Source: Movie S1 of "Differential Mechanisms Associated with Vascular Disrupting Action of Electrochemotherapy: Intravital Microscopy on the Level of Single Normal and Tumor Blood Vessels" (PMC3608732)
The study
The authors grow human HT-29 colorectal carcinoma tumours in the skin of SCID mice fitted with a dorsal window chamber. In anaesthetised mice they use intravital fluorescence stereomicroscopy to study how electric pulses, alone or with the drug bleomycin, affect tumour vessels and the normal vessels around them.

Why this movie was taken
It is the untreated control, with no pulses and no drug. A fluorescein-labelled 70 kDa dextran, shown in greyscale, was injected behind the eye (retro-orbital plexus). Its fluorescence marks vessels that carry blood; signal outside vessels reports dextran in the tissue. Single field at 80x magnification; the tumour is not outlined or labelled in the frames. The printed clock gives time from dextran injection, from 20 s to 58 min; the protocol takes images every 20 s at first and then every 2 min, so playback time is not uniform. Scale bar 500 µm.

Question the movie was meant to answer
Without treatment, how does dextran fluorescence inside and outside the vessels behave over about an hour after injection?

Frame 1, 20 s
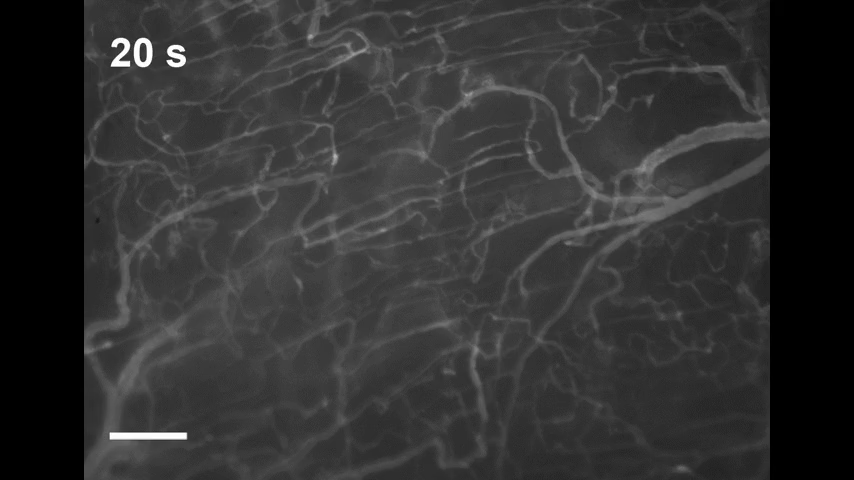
The circulation has already carried the dextran through this patch of window-chamber skin: 20 s after injection it fills the wide trunk vessels, their branches and many capillaries, so most of the visible network is open to blood. The finest vessels may still be filling, and one still frame cannot show which of them remain empty. Thick vessels joining near one edge are probably feeding arterioles and draining venules, though one frame cannot give flow direction. The long, straight, parallel capillaries probably run along fibres of the thin skin muscle, while more winding networks lie elsewhere. Winding alone does not identify tumour vessels, and the tumour is not marked.

Endothelial cells line these vessels and control what leaves the plasma. A 70 kDa dextran is close to albumin in size, and in normal mouse skin little of it escapes within an hour (PMC4368817); tumour endothelium is often leakier, with looser junctions and patchy pericyte cover. At this moment the dextran is mainly intravascular: vessel edges stand out against darker tissue. The faint haze between them could be early leakage, out-of-focus deeper vessels or autofluorescence.

With no pulses or bleomycin, the movie tests baseline behaviour: whether vessels stay perfused, how fast plasma dextran falls through clearance and leakage, and whether it builds up in the interstitium.

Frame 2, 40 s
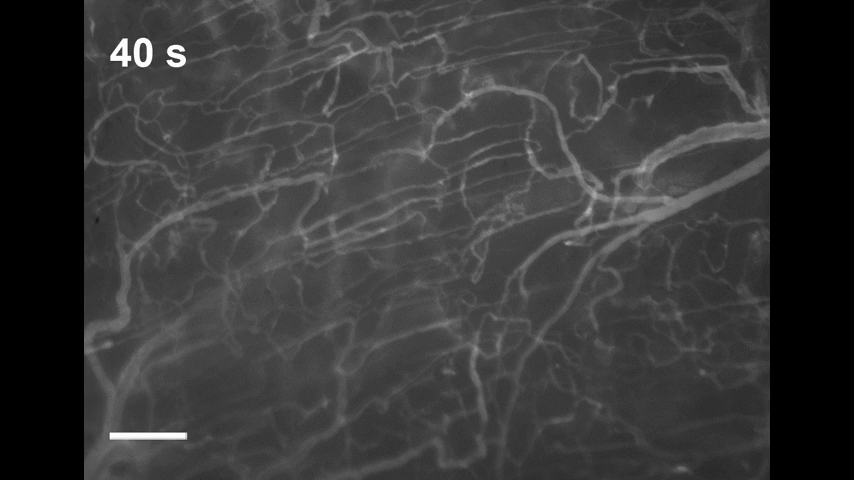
The circulation is still loading with dextran: between 20 and 40 s the signal rises by roughly 15% across the whole field, in the right-hand trunks by about 20%. Dextran is probably still passing from the orbital plexus into the blood and mixing through the plasma, though a change in exposure would also brighten everything together.

A few fine vessels gain more than their surroundings. Beside the upper feeding or draining vessel, a thin parallel capillary now shows as a continuous path curving back to its larger neighbour. A short branch reaching the blunt end of the wide trunk becomes visible, and some capillaries below the main junction stand out better. Plasma entering slow or intermittently perfused capillaries probably explains this. In other microvascular beds, arteriolar tone and red-cell traffic shift flow between capillaries over seconds; a slight focus change could also contribute, and new vessel growth is far too slow.

The right-hand trunks show no clear change in calibre. The tissue between vessels lightens together with the trunks, with no plume at any vessel wall. Blood filling unresolved capillaries at depth could do this as easily as early leakage.

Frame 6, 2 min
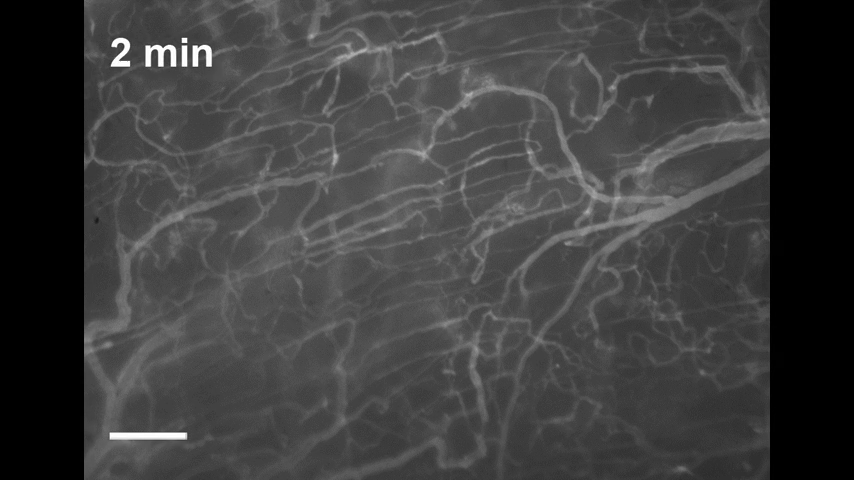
The microcirculation is still bringing its slowest capillaries into the dextran-carrying pool, while the main supply and drainage stay steady. Winding capillaries below the large junction stand out progressively as a connected mesh, a fine loop beside the tuft of small vessels left of the junction becomes traceable, and a thin vessel appears alongside the upper trunk. They emerge by about 80 to 100 s and persist to 2 min, so this is not frame-to-frame flicker. Labelled plasma probably reaches these segments late because flow through them is slow or intermittent, though a small focus shift could sharpen some of them.

The trunks keep their calibre and much of their brightness, so there is no sign of constriction or of rapid plasma clearance. The tissue between vessels lightens slightly, most clearly among the parallel capillaries, but vessel edges stay distinct and no leakage plume forms. Slow dextran escape is possible, but blood in deeper, unresolved vessels would give the same haze.

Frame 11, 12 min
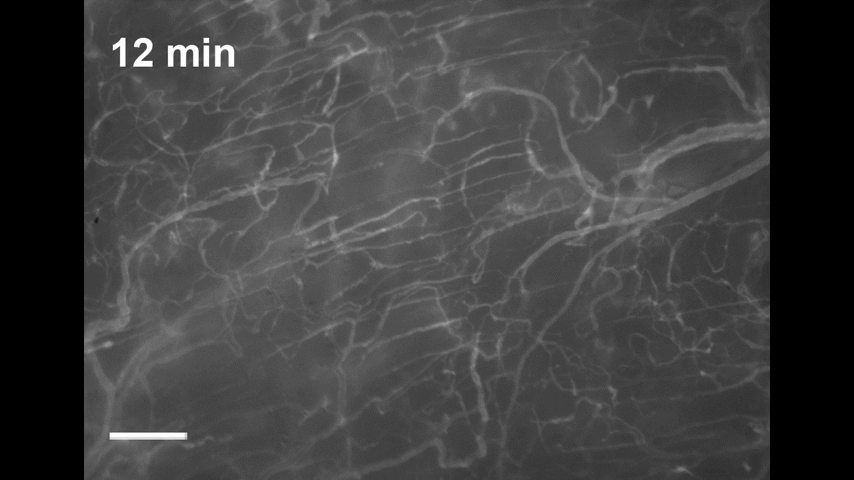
Dextran now changes unevenly among the vessels rather than simply filling them. A link between the long arching capillary above the left-hand trunk and the small vessels beneath it appears by 4 min. Near that trunk a short branch brightens from about 6 min, and the lower part of a cross-link between the parallel capillaries follows at 8 to 10 min, weaker again at 12. Capillary loops below them and part of the mesh farther from the large junction become clearer by 10 to 12 min. Other vessels fade: the arched vessel loses about a third of its contrast, more at its far end, and the thin capillary beside the upper trunk and the winding vessel just below the junction also weaken. Opposite changes in neighbouring vessels probably reflect different red-cell content or supply, although focus changes could contribute and no frame measures flow.

The trunks also lose contrast, by about 15% in the upper right-hand trunk and a third in the lower one. The labelled column of the lower trunk narrows by about a quarter between 2 and 10 min, and the left-hand trunks narrow more, while the upper one changes little. Mild constriction, partial loss of labelled plasma or a focus change could produce this. Falling plasma dextran probably explains much of the loss in brightness.

Tissue lightens only slightly and levels off by about 10 min, with no leakage plume. In normal skin given the same size of dextran, tissue signal peaks within 5 min and then declines (PMC4368817).

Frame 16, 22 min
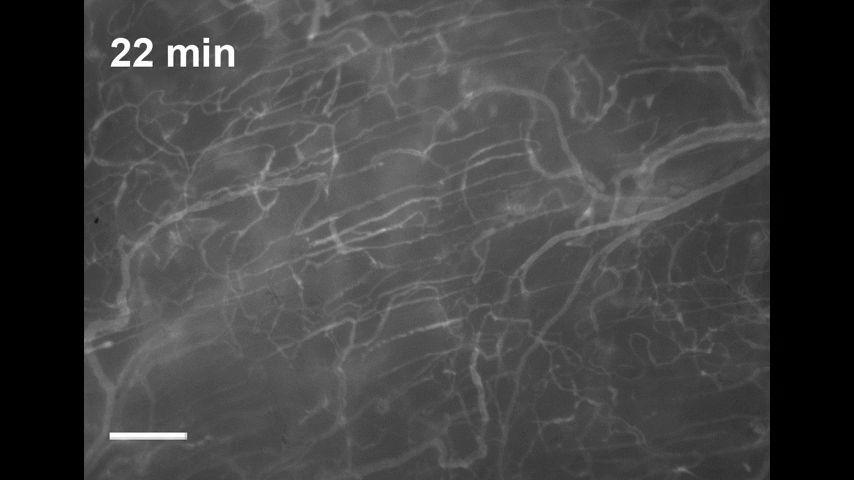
Small branches keep gaining and losing labelled plasma, with no general loss of perfused vessels. A short curved vessel joining the far end of the arched vessel regains signal by 14 min and keeps it through 22 min, so its earlier fading was reversible, not permanent closure. Some capillary segments above the left-hand trunk are also clearer at 22 min, while the arched vessel and the small-vessel tuft left of the main junction gradually dim. Shifts in arteriolar tone or red-cell content probably contribute, as could small focus changes.

One capillary below the parallel group looks beaded at 22 min. Red cells exclude dextran, so cell trains separated by plasma could produce this, but these intervals cannot show flow.

The right-hand trunks lose about a quarter of their contrast over these ten minutes without further clear narrowing, consistent with dextran being cleared from plasma. The surrounding tissue hardly changes up to 20 min. At 22 min vessels and tissue all brighten together by about 6%; so uniform a jump fits a change in illumination or exposure better than new dextran. No plume forms. Below the parallel group, one thin vessel is now slightly darker than the tissue beside it, having been slightly brighter at first. Its lumen may hold mostly red cells, or the tissue around it may be gaining light.

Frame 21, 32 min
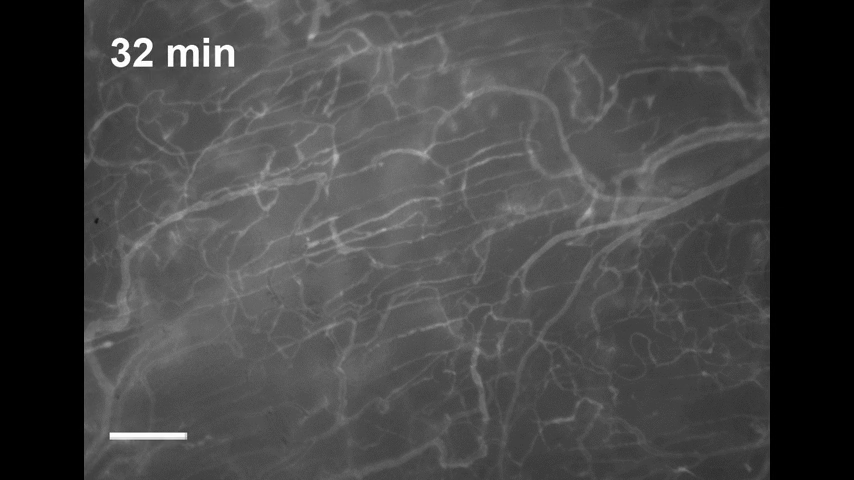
The tissue around the parallel capillaries and the loops above the left-hand trunk is now gaining dextran signal while the right-hand tissue is not. After the field-wide jump at 22 min, the left-centre background still climbs by about 7%, whereas the tissue around the right-hand trunks and mesh stays nearly flat. A bed of leakier vessels would do this, but light from deeper vessels or a drift in illumination cannot be excluded. The thin vessel below the parallel group supports real build-up outside vessels: it becomes a clearer dark thread because the tissue beside it brightens while the vessel itself does not. The haze has no sharp plume, so escape, if this is escape, is gradual.

Small branches continue to vary. The short curved vessel at the arched vessel's far end dims to about 26 min, then returns brighter by 30 to 32 min, and the far end and its fine link toward the parallel capillaries recover part of their signal with it. The side branch beside the left-hand trunk weakens. These vessels probably share supply, so changing arteriolar tone or red-cell content upstream could move them together, though slight refocusing could contribute.

The beaded capillary below the parallel group stays beaded, so red-cell trains remain possible without being proved. The right-hand trunks keep their width and nearly all their contrast, so plasma loss of dextran is slow in this interval.

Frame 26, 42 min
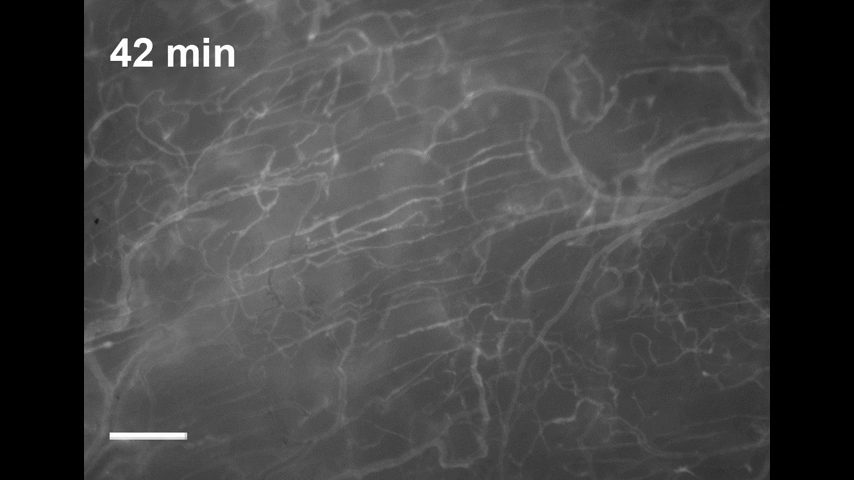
Several small branches lose signal together between 38 and 40 min. The short curved vessel at the arched vessel's far end, bright through 38 min, falls to about half its contrast. The cross-link between the parallel capillaries, the capillary leading from its lower end and the short vessel below the group dim at the same time, while the uppermost long capillary of the group becomes more continuous. A shared change in supply could redirect plasma through this ladder-like network. Sharpness across the field also drops a little at 40 min, so a focus shift may explain part of it.

The right-hand trunks keep similar widths but stand out less, the lower one most, and the left-hand trunk weakens too. Falling plasma dextran explains this better than constriction, because the widths do not follow the brightness.

The left-centre tissue brightens only slightly more while the right-hand tissue stays flat. Against this haze the thin dark vessel below the parallel group reaches its strongest contrast at about 40 min, and the lower end of the wide branch running from the left-hand trunk to the parallel group also turns dark. These vessels probably contain plasma-poor blood in front of dextran-bearing tissue, although deeper labelled vessels could supply the light behind them. No plume appears at any wall, so there is still no abrupt barrier failure or field-wide loss of perfusion.

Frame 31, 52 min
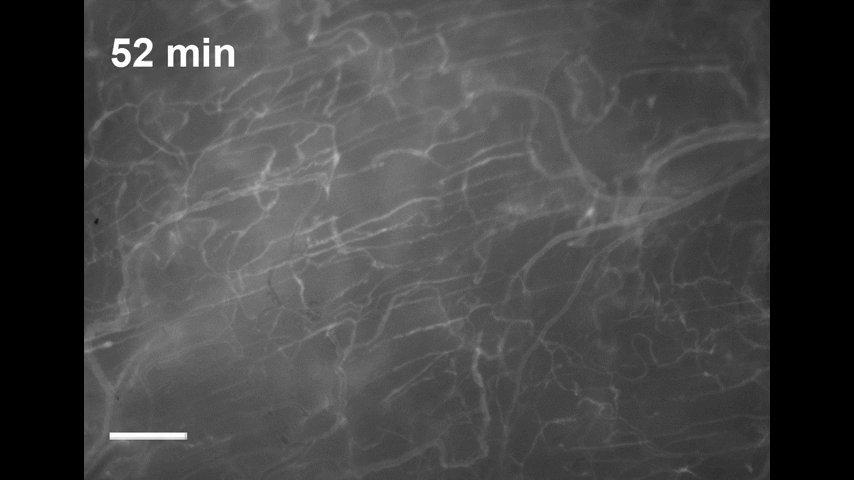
Small branches keep changing, and the cross-link between the parallel capillaries is carrying dextran again by 44 to 46 min, so its loss was temporary. A short bright rung near its upper end appears at 44, vanishes at 46 and returns at 48 min, showing that some changes are faster than the two-minute sampling. Above the left-hand trunk, the long arching capillary that had been fading brightens again at 52 min, together with a capillary in the right-hand mesh. The short vessel below the parallel group also returns at 52 min; it was visible from the start until about 38 min, so this is refilling, not a first arrival of plasma.

Other vessels lose signal: both limbs of the angular vessel above the upper trunk, the wide branch between the left-hand trunk and the parallel group, and the winding vessel below the main junction. Fluctuating red-cell content and arteriolar tone could do this; in other window-chamber tumours red-cell flux fluctuates about two to three times an hour (PMC7793090). Vessels in the upper centre also blur, so focus contributes there.

The right-hand trunks keep losing contrast, by roughly a sixth, with little change in width. The left-centre tissue goes on brightening while the right-hand tissue does not, still without a plume. This fits slow plasma loss together with gradual build-up in one bed of tissue.

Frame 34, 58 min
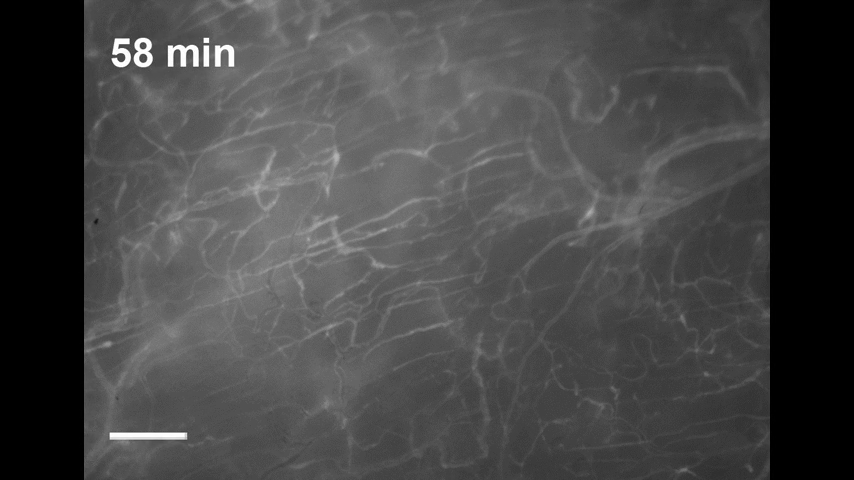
The microcirculation ends the hour with much of its network still labelled and its small branches still changing. The cross-link between the parallel capillaries strengthens by 56 min, together with the capillary that continues from its lower end and an oblique capillary below the group. The long arching capillary above the left-hand trunk gains further, while the arched vessel dims. Changing red-cell content or arteriolar tone probably drives these differences, though vessels in the upper centre are also losing focus.

Above the left-hand trunk, a diffuse bright patch appears between 54 and 56 min. A capillary beside it blurs while others nearby stay sharp, and a fainter patch lay at the same place at 12 min. A blurred vessel refilling or moving relative to the focal plane is therefore likelier than new leakage, though a small escape of dextran cannot be excluded.

By now the upper right-hand trunk has lost about half the contrast it had at 2 min and the lower one about two thirds, with the upper trunk nearly as wide as before. The left-centre tissue, by contrast, has gained about a quarter over the same time, up to nearly 40% in places, while the right-hand tissue is where it started. Thin vessels still show dark against that haze. Untreated vessels thus keep their label for an hour while plasma dextran probably falls and escapes gradually into one region, without sudden constriction or barrier failure.

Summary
Blood carries the 70 kDa dextran, so a vessel's fluorescence reports labelled plasma inside it, while endothelium limits escape into tissue. By 20 s the trunks and most of the network are labelled; the whole field brightens by about 15% by 40 s, and slower capillaries fill by 2 min, including the mesh below the main junction. From about 4 min to the end, small branches gain and lose signal in opposite directions, often reversibly. The cross-link between the parallel capillaries strengthens by 8–10 min, weakens at 40–42 min and returns by 44–46 min. Red-cell content or arteriolar tone probably changes, though focus drift contributes and flow is not measured.

Trunk contrast falls steadily. The upper right-hand trunk keeps nearly its full width; the labelled columns of the lower right-hand and left-hand trunks narrow between 2 and about 10 min, for reasons the movie cannot settle. Tissue lightens everywhere by 2 min. Later it keeps brightening only in the left-centre region, around the parallel capillaries and the loops above the left-hand trunk, and stays flat on the right. A uniform 6% jump at 22 min is probably an imaging change and is allowed for here.

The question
The movie answers largely. Inside vessels, dextran fluorescence rises within 20 s to 2 min, then trunk contrast declines, by about half in the upper right-hand trunk and two thirds in the lower one at 58 min, while much of the network stays visible. The 20 s, 2 min, 22 min, 42 min and 58 min frames show this. Outside vessels, the response is regional: between 2 and 58 min the left-centre background gains about a quarter, up to nearly 40% in places, while the right-hand background does not change overall. In normal skin the same dextran gives a tissue signal that peaks within 5 min and then declines (PMC4368817), so the left-centre rise fits gradual escape from leakier vessels. Widefield haze also contains light from deeper vessels, so extravasation is likely rather than proved. No plume or abrupt barrier failure appears. Tumour and normal vessels cannot be compared because the tumour is unmarked. Plasma clearance would need calibrated intensities or blood samples.

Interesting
First, thin vessels below the parallel capillaries turn from slightly bright to dark against the haze (12, 32, 42 and 58 min). The vessel stays at nearly the same brightness while the tissue beside it brightens, so a general rise in illumination is an unlikely cause. Plasma-poor blood in front of leaked dextran would explain it, and this region may be tumour. Confidence is moderate. Optical sections with a tumour-cell label would test it.

Second, small branches exchange signal over minutes while the right-hand trunks persist, most clearly at the cross-link (38, 42 and 46 min). Red-cell flux in other window-chamber tumours fluctuates two to three times an hour (PMC7793090). Some changes here are faster than the two-minute sampling, so no rhythm can be read. Confidence is moderate because focus shifts. Fast imaging of labelled red cells with focal stacks, before and after blocking arteriolar tone, would test it.

Third, the upper right-hand trunk has brighter margins and a dimmer centre. The pattern is present at 20 s and does not build up over the hour, which argues against slow uptake into its wall. Flanking capillaries or light absorption by red cells in the core could explain it. Confidence is low. Optical sections with a second, later-injected plasma tracer would distinguish them.

